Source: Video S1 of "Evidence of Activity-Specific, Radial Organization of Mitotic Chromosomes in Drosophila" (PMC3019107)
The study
The authors use high-resolution fluorescence microscopy of live and fixed Drosophila cells to ask where particular chromatin loci lie within chromosomes, and whether their position is related to transcriptional activity.

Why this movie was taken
It follows labelled chromatin over time in live primary cultures isolated from embryos of the line msl3-gfp, His2AvDmRFP1; msl3-gfp. No treatment is described. MSL3-GFP is a component of the dosage compensation (MSL) complex and marks its binding sites on the euchromatic arm of the male X chromosome. His2AvDmRFP1, a histone H2A variant fused to mRFP, labels total chromatin. The movie's colours are not stated; green is presumably MSL3-GFP and red His2AvDmRFP1. Single panel. Each frame is a maximum intensity projection of 6 optical sections 0.5 µm apart, taken every 40 s; 46 frames, so about 30 min if each frame is one time point. No scale bar or clock is given.

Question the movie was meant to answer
How do the arrangement and appearance of the MSL3-GFP-labelled chromatin and of total chromatin change, if at all, over the cell cycle, including mitosis?

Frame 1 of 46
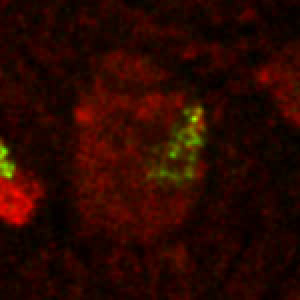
The large central nucleus belongs to a male cell in interphase, or at most the very start of prophase, with its X chromosome still spread out as a territory. In male flies the MSL complex binds active genes along the single X and acetylates histone H4 at lysine 16, roughly doubling their output. MSL3, a chromodomain subunit, helps the complex spread onto transcribed genes marked by H3K36 methylation, so MSL3-GFP paints the X's active euchromatin, while His2Av-mRFP shows all chromatin.

Here MSL3 forms a loose mesh of spots and short strands confined to one side of the nucleus, near its edge, as expected for a decondensed chromosome territory. The histone signal is faint and diffuse through the rest of the nucleus, with no separate chromosomes; a brighter focus at the opposite edge may be heterochromatin. A neighbouring cell, partly in view, has much denser chromatin with MSL3 packed into a compact patch beside it, either because it is condensed or because its nucleus is simply smaller.

If the central cell, perhaps a neuroblast given its size, enters mitosis, the movie can test whether MSL3 stays on the X as the chromatin compacts, and where the bound chromatin lies within the condensed chromosome.

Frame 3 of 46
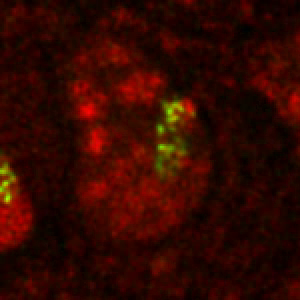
The central nucleus may be starting to condense its chromatin. Over about 80 s, the diffuse His2Av signal gathers step by step into several denser clumps, mostly along the edge opposite the X and at one end of the nucleus, while the rest stays finely granular. These clumps are probably heterochromatin, which compacts readily in early prophase, but a small change in the depth sampled by this thin stack could also bring them into view.

The X territory keeps its MSL3 and narrows from an open mesh into a tighter column of spots and short strands. A histone-rich focus without MSL3 sits at its tip. It could be the X's pericentric heterochromatin, which the MSL complex largely leaves unbound. The histone-poor area between the X and the opposite clumps may be the nucleolus.

The neighbour now shows a smooth, rounded nucleus with stranded MSL3, which favours a small interphase nucleus over a condensed one.

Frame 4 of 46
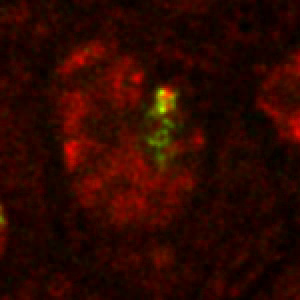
The X appears to be compacting unevenly. Over this 40 s step, the MSL3-bound chromatin at one end of the territory draws into a tight, bright block, while the rest thins to a dimmer chain of loops and spots trailing toward the nuclear interior. MSL3 stays on the X, and the block is brighter probably because its binding sites are packed closer together, not because more protein has been recruited.

The histone-rich focus at that end now has MSL3 along both flanks and partly overlapping it. It may still be pericentric heterochromatin beside the bound arm, but condensed X euchromatin is now also possible, and overlap in the projection cannot separate them.

Elsewhere, histone-dense chromatin lies in patches along the nuclear edge, around a poorer interior. That fits early prophase, when condensing chromatin often stays near the envelope. However, the neighbours have also shifted, so cell movement or a change in sampled depth could explain part of this, and no separate chromosomes are visible yet.

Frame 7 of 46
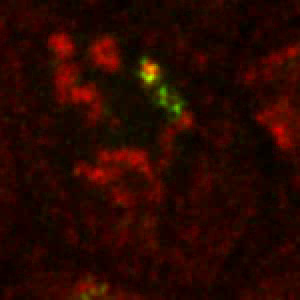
The cell is now convincingly in prophase. Over about 2 min its chromatin goes from granular clumps to thick, separate segments, first along the nuclear edge and then throughout, and the diffuse histone haze between them largely clears. This is expected as condensins compact each chromosome and draw chromatin out of the interior. The cleared space is now too large to be just a nucleolus, as I suggested earlier. Nothing here reports whether the nuclear envelope is intact.

The X keeps its MSL3 while it condenses. The loose mesh becomes a short beaded chain along the nuclear edge, ending in a tight knot where MSL3 lies around and partly over a histone-rich core. The rest of the chain has strikingly little histone signal, so MSL3-bound chromatin may be compacting later or remaining looser, although projection hides detail. A histone-rich, MSL3-free segment now touches the opposite end. It is another candidate for the X's pericentric heterochromatin, or simply a neighbouring chromosome.

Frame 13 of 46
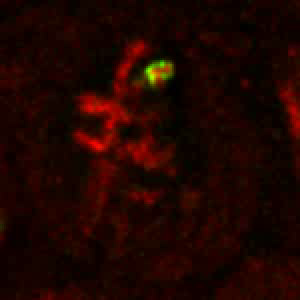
The cell has probably passed from prophase into prometaphase. Over about 4 min, its clumped chromatin resolves into smooth rods that first curve around an empty interior. In the last 80 s or so they draw toward a common axis, with arms splayed outward. That fits loss of the nuclear barrier and spindle capture of centromeres, though neither is labelled; in fly neural stem cells the barrier is lost at prometaphase while a bounding envelope persists around the spindle (PMC8491657). The V-shaped pair of arms could be a metacentric autosome bent at its centromere.

MSL3 remains on the X throughout. The beaded chain thickens into a curved rod and gains histone signal along its length while still extended, so the arm that seemed histone-poor was probably just compacting later. It then shortens into a block within about 80 s, which may be partly an arm turning end-on. MSL3 now forms an incomplete, weak rim around a histone-rich core, suggesting that bound, active-gene chromatin lies toward the condensed arm's surface, although a curled or end-on arm could look similar in projection. The MSL3-free segment joining its inward end until shortly before now is the better candidate for pericentric heterochromatin, which weakens my opposite-end suggestion.

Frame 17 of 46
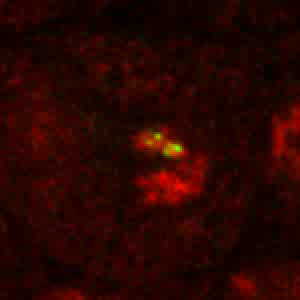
The cell has probably passed through metaphase into anaphase. Over the first 80 s its rods draw together into a dense, oblique bar with arms still projecting, as expected when kinetochores balance on the spindle. Within the next 40 s the bar breaks up: smaller histone masses lie on one side and larger ones on the other, spread roughly across the former plate. This abrupt step fits cohesin cleavage and sister separation. By now one compact, curved group remains in focus, displaced from the plate, while a diffuse histone haze has risen inside the mother cell on the other side of the former plate. That haze is probably the sister group carried out of the shallow stack by a tilted spindle, although a nucleus lying beneath could look similar.

MSL3 stays on the X throughout. The congressing X lengthens again by roughly half, so its earlier shortening was partly tilt, and its MSL3 resolves into strands, then several foci flanking histone-rich chromatin. These could reflect surface binding, separate binding domains or paired sister chromatids. As the plate splits, most MSL3 lies on the group that stays in focus, with a faint trail reaching back toward the other, perhaps the sister X. Two smaller patches now remain at the group's edge, probably parts of one sister X.

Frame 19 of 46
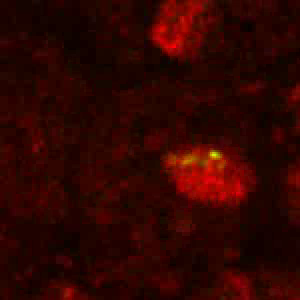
The in-focus chromosome group is probably gathering into a daughter nucleus, passing from late anaphase into telophase. Over about 80 s the open, curved histone mass closes the gap between itself and the MSL3-marked X, then fills out into a finely granular oval. In other cells, telophase chromosomes cluster like this as the envelope seals around them and compaction eases. Without an envelope or spindle marker, though, a rotating group or a change in sampled depth could look similar. A neighbouring nucleus enters view at the same time, from outside the mother cell's outline rather than from the far side of the former plate, so it is probably not the missing sister.

MSL3 still marks the X, which is now drawn in along one edge of the mass. Its two patches become a row of foci, favouring parts of one sister X over two chromatids, but not proving it. Most foci then dim, leaving one bright spot. Looser chromatin, partial MSL3 loss or depth could explain this.

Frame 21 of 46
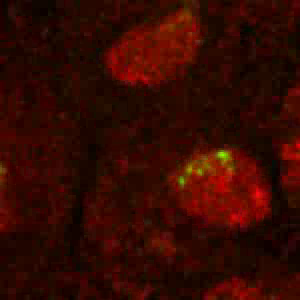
The daughter nucleus is decondensing and enlarging, which fits late telophase passing into early G1. Over about 80 s its flattened oval swells by about two thirds in area into a rounder nucleus, and its histone signal becomes dimmer and more finely granular while its summed signal changes little, as expected when the same chromatin fills more space. In other cells, a re-formed envelope importing proteins drives this swelling; no envelope is labelled here.

A narrow histone-poor cleft now separates the daughter's cytoplasm from the hazy region where the sister probably lies. It was not evident before and fits cytokinesis, though no membrane is labelled.

MSL3 remains on the X, which opens into an arc of separate foci along one edge, again clearly visible. This argues against lasting MSL3 loss as the cause of the earlier dimming; looser packing or depth is likelier. Two histone-dense, MSL3-free clumps stand out at the opposite edge. They may be pericentric heterochromatin on the former pole side, a Rabl-like arrangement left by anaphase.

The neighbouring nucleus also becomes larger and smoother as more of it enters view, now with a faint MSL3-like signal at its far end, so it may belong to another male cell.

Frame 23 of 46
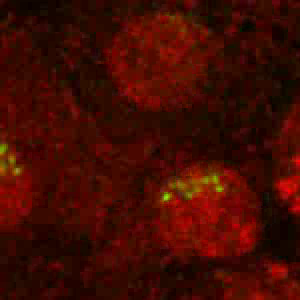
The daughter nucleus continues the re-expansion expected of early G1. Over about 80 s it changes from a flattened oval to a nearly round nucleus, and its histone signal stays finely granular. The histone-dense clumps persist at the edge opposite the X, as expected if they are pericentric heterochromatin, which stays compact while euchromatin loosens. The preserved polarity still fits a Rabl-like layout.

The X keeps its MSL3 and loosens further. Its arc opens into looped strands, then a band of foci joined by dimmer signal, and the largest bright block breaks into smaller spots. This begins to resemble the loose territory seen before division, with no sign of the complex having to reload.

The other nucleus also rounds up and dims to a similar size, but part of this may simply be its entry into the stack. Its MSL3-like signal remains faint and lies on the side facing away, whereas sister X arms trailing in anaphase should face each other. Together with its arrival from outside the mother cell, this makes it an unlikely sister; the hazy region across the cleft is the better place to look.

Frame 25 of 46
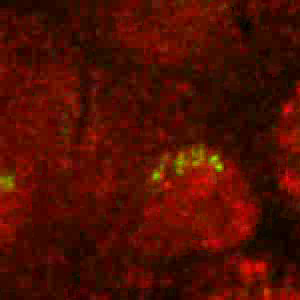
The daughter nucleus is still expanding in early G1. Over about 80 s its outline widens modestly, though one side blurs into the background, and its histone signal remains finely granular. The histone-dense clumps stay along the edge opposite the X, so the Rabl-like polarity persists. A histone-poorer patch now lies just inside those clumps. It could be a nucleolus re-forming, since Drosophila rDNA sits in X and Y heterochromatin, but it is clear only in this last frame and may be sampling noise.

MSL3 stays on the X, whose band first resolves into distinct foci and then bows into a longer arc along the nuclear edge, with wider gaps between clusters. Decondensing chromatin between groups of binding sites, carried outward as the nucleus swells, would produce this, although a slight rotation could contribute.

Across the thin cleft, part of which shows again in this last frame, the hazy region now resembles a large, dim nucleus, with a trace of MSL3 at the edge nearest the cleft. It is the likelier sister. The other nucleus shifts away and loses its clear outline, probably by leaving the stack.

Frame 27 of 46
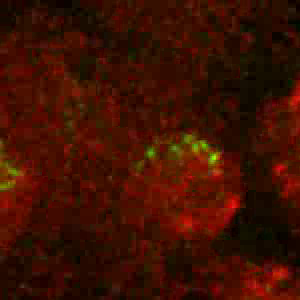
The daughter nucleus seems to be settling into early G1. Over about 80 s it shows no clear further growth, and its histone signal stays finely granular but dimmer. Because the surroundings dim too, bleaching or depth probably contributes, so this cannot be read simply as further decondensation.

The X keeps its MSL3 and its place along one edge. Its foci first run together, then, in the last 40 s, separate into smaller spots strung along a slightly longer arc. Loosening of chromatin between clusters of binding sites would do this, but a small rotation could too. The opposite edge still holds histone-dense chromatin, first as a crescent and then as two main clumps, so the Rabl-like polarity persists.

The histone-poor patch I tentatively called a re-forming nucleolus does not persist as a distinct area, so that was probably sampling noise.

In the large, dim nucleus beside the cleft, faint MSL3 foci become clearer and then weaken again, as expected of a second X territory near the limit of the sampled depth. A neighbouring cell's MSL3 opens from a patch into strands, probably as more of its X enters view.

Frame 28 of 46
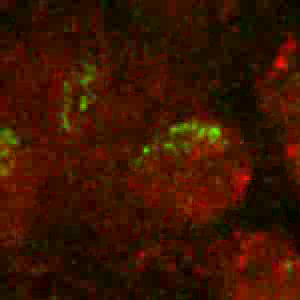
The daughter nucleus probably did not change much in 40 s. It remains a finely granular early G1 nucleus, with MSL3 on the X along one edge and a histone-dense clump persisting at the far side, though the second clump is less distinct. Its X now appears as a fuller, partly double row of foci rather than a single string. Because the neighbouring cells also shift together and change in appearance, more of the X entering the stack is likelier than new MSL3 binding or a sudden rearrangement.

The most informative change is a second MSL3-marked territory, two loose, roughly parallel strands in the large, dim nucleus beside the cleft. Its faint foci were already hinted at there, so the same depth change probably brought it fully into view. It lies where a sister's X would be expected if X arms trailed toward the former plate in anaphase, and in the region where the diffuse histone signal appeared as the plate split. That makes it a likely sister, although no continuous track through the stack proves its lineage.

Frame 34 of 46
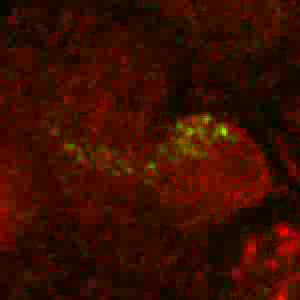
The daughter nucleus is probably loosening further into interphase. Over about 4 min its dense heterochromatin clump first spreads into a crescent and then fades to a thin rim along the far edge, leaving a more even nucleus. Rotation or depth could contribute, but the Rabl-like polarity is now less distinct.

Its X keeps MSL3 and broadens from a compact band into a territory of many small foci reaching into the nucleus, much like the mesh before division. One focus stays brightest, perhaps a cluster of strong binding sites. MSL3 dims and recovers between successive frames, so this is sampling depth rather than release and rebinding.

The second X swings by roughly 80° within about 2 min, its near-upright strands becoming an oblique chain, and then keeps that general direction. It almost disappears in one frame and returns as a chain whose end meets the daughter's X. The swing suggests nuclear or cell rotation, the brief loss suggests depth, and the apparent contact may be overlap in projection. The faint histone area it borders is larger and dimmer than the daughter. In fly neural stem cells the larger sister nucleus does look dimmer in histone as its chromatin spreads (PMC8491657), but here depth could explain the difference.

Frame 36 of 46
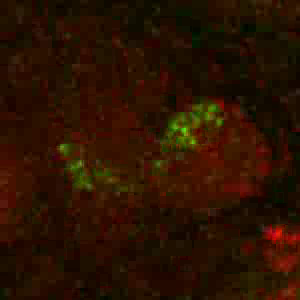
The daughter nucleus remains in early interphase, its X still an open territory. Over 80 s the MSL3 foci first line up as a band along the nuclear edge, then open into a mesh of small spots around darker gaps, with a separate focus trailing from one end. This fits decondensed chromatin carrying many clusters of bound sites. The focus that was brightest no longer stands out, so my suggestion of a strong-site cluster there is weakened.

MSL3 looks stronger on both X territories while histone signal dims across the field. A shared change in focus or signal level explains this better than new binding in two nuclei at once.

Histone-dense clumps reappear on the far edge, so the Rabl-like polarity has probably persisted and their earlier fading was largely depth or rotation.

The second X becomes a compact cluster with a fainter side branch, clearly separated from the daughter's X. The apparent contact was therefore probably projection overlap; sisterhood remains likely but unproven.

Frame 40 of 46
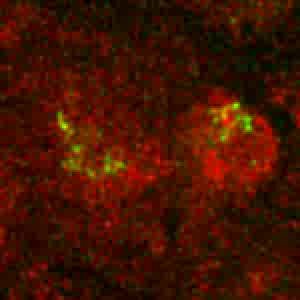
The daughter's X travels around its nucleus while the nucleus remains in early interphase. Over 160 s it moves step by step along the nuclear edge, by roughly 45°. Rotation of the whole nucleus, or rolling of the cell, would do this, but the histone-dense chromatin gives only weak support: it stays near the same stretch of edge for most of the interval and appears farther round only in the last frame, when histone signal jumps. Migration of the X within the nucleus, or a tilt that changes which chromatin is sampled, therefore remains possible, and the Rabl-like polarity cannot be judged here.

The X keeps its MSL3. Its mesh lengthens into a band, then opens into branched strands with gaps, as expected of loose chromatin linking clusters of binding sites, though the turn also changes the view. The second X spreads from a compact cluster into a curved, V-shaped chain, so both territories are open.

Histone signal jumps everywhere in the last 40 s, background included, so it reflects acquisition or display rather than renewed condensation. The apparent thinning of MSL3 in that frame is equally doubtful. Because the daughter's X has now turned away, the facing of the two X territories no longer helps identify sisters.

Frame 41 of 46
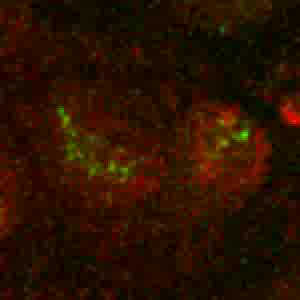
The daughter nucleus probably stays in early interphase, with no clear change of state in 40 s. Its histone signal falls back along with the whole field, which confirms that the previous jump was acquisition or display rather than condensation. What remains is a nucleus with chromatin around its edge, strongest along one flank.

MSL3 stays on the daughter's X, but the branched strands now show as one bright focus with several dim ones deeper in the nucleus. The bright focus corresponds to the larger of the earlier clusters, so those sites remain occupied. The second X keeps its V-shaped chain and looks slightly more continuous, so general loss of MSL3 is unlikely; part of the daughter's X has more likely turned or moved out of the stack.

A very histone-dense mass without evident MSL3 appears in a neighbouring cell at the field's edge. It could be a condensed or mitotic nucleus, or a dying cell, but too little is visible to tell.

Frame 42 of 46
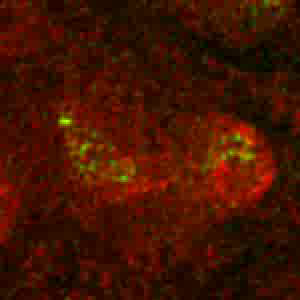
The daughter nucleus remains in early interphase, and its X still carries MSL3 along much of its territory. The single bright focus and dim neighbours of 40 s ago are replaced by two short strands around a gap, with a fainter tail reaching the side toward the second X. Such quick recovery supports my view that part of the X had left the sampled depth rather than lost its MSL3.

Histone-dense chromatin forms a crescent along the outer edge beside the X, with another patch bordering the MSL3 strands, so it no longer lies opposite the X and the earlier polarity is hard to recognise. The X has meanwhile moved farther round the nucleus and appears nearer its centre, as an X turning in depth would. Histone signal rises across the field, background included, so this is not condensation.

The second X changes from a V-shaped chain to a mesh of small foci, with one bright focus set apart at its end. Both territories thus look decondensed, though turning or depth could explain the new shapes. The histone-dense mass in the neighbouring cell is no longer evident, so its nature stays unknown.

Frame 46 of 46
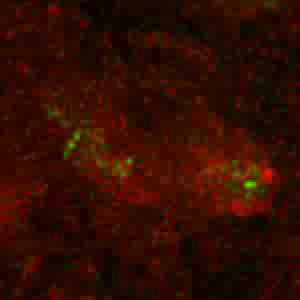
The daughter nucleus ends the movie in early interphase, its X still loose and carrying MSL3. Over 160 s the two strands draw into a compact, ring-like cluster, open into an arc, and end as one bright focus among dim ones. Because histone signal also falls in the last frame, sampling depth or signal level explains that dimming better than MSL3 release.

A histone-dense, MSL3-free clump stays beside the X as both shift together around the nuclear edge, so the nucleus is probably still turning. The clump could be the X's own pericentric heterochromatin or a neighbouring chromosome. With dense chromatin now flanking the X, my earlier reading of a persisting opposite-side polarity is weaker.

The second X changes from a mesh to a long chain, then to a chain with a separate short row of foci, as expected of decondensed chromatin.

Overall, MSL3 stayed detectable on the X from prophase through division into interphase, while its chromatin compacted and reopened. That argues for retention, although exchange of individual molecules cannot be excluded.

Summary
In male flies, the MSL complex binds active genes on the single X and raises their transcription; MSL3-GFP therefore follows that chromosome's active euchromatin through division. At the start, the X was a loose mesh of foci at one nuclear edge. By about 4 min total chromatin had condensed into thick segments, while the X became a beaded chain ending in a knot. By 8 min the chromosomes were smooth rods, probably in prometaphase, and MSL3 formed an incomplete rim around the compact X's histone-rich core. The chromosomes probably aligned, then separated at about 10–11 min; spindle and envelope were unlabelled. One group stayed in focus and gathered into a daughter nucleus by about 12–13 min, while a histone haze, probably its sister, appeared across the former plate. A histone-poor cleft then appeared between them at about 13 min, which fits cytokinesis. The daughter swelled roughly threefold in projected area by 18 min, with histone-dense clumps opposite the X. Its X opened into an arc of foci by 13 min and a mesh by 23 min, and remained loose at 30 min. A second X territory, faint from about 16–17 min and clear at 18 min, lies in the hazy nucleus beside the cleft and is probably the sister's.

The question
The movie answers this partly. It shows clearly that MSL3 stays detectable on the X through mitosis while its arrangement changes: a mesh in frame 1, a compact rim around histone-rich chromatin in frame 13, patches at the edge of the segregating group in frame 17, an arc in frame 25 and a mesh in frame 36. Another MSL protein, MSL2, also stays on the mitotic X in larval neuroblasts (PMC7841436). Total chromatin condenses and decondenses over the same period. Frame 13 suggests that bound chromatin lies toward the condensed chromosome's surface, but the rim is weak and the arm may be seen end-on. The study's fixed metaphase stack (Video S2) supports it: MSL3 foci lie mainly toward the outer sides of the two chromatids, and the inner end of the arm lacks MSL3. Frames 17–19 cover anaphase poorly because the sister was out of focus. Late brightness changes cannot measure MSL3 binding.

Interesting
1. The outer two thirds of the X's MSL3-bound chromatin had about half to 0.7 of the typical histone signal of other chromosomes in frame 7, and more than they had by frame 11. It may compact later than other chromatin. However, the ratio fell to near or below theirs in frames 14–15, so overlap and tilt contribute. Confidence is low to moderate. Volumetric imaging with a DNA dye and a matched, MSL-free autosomal arm marker could separate these.

2. The X reopened into an arc of foci by frame 21, about 3 min after probable anaphase. Retained MSL3 may help dosage compensation resume promptly. The reopening is fairly certain; its function is a guess. In the study's larval-brain movie (Video S4) the X stays in compact blocks for about 8 min after mid-anaphase, so the pace may differ between cells. FRAP would measure exchange during mitosis, and nascent X-linked RNA imaging would time reactivation.

3. The daughter's X and histone-dense clumps began on opposite edges. Between frames 36 and 46 the X moved about 140° around the nucleus, roughly 20° per minute, yet the dense chromatin followed it clearly only at the end, when it lay beside the X. Rotation partly in depth could explain this, as could movement of the X relative to other chromatin. Confidence is high for the X's movement, low for its cause and for a lasting Rabl-like layout. Centromere and envelope markers in full 3D would test these, and microtubule disruption would test what drives the turning.

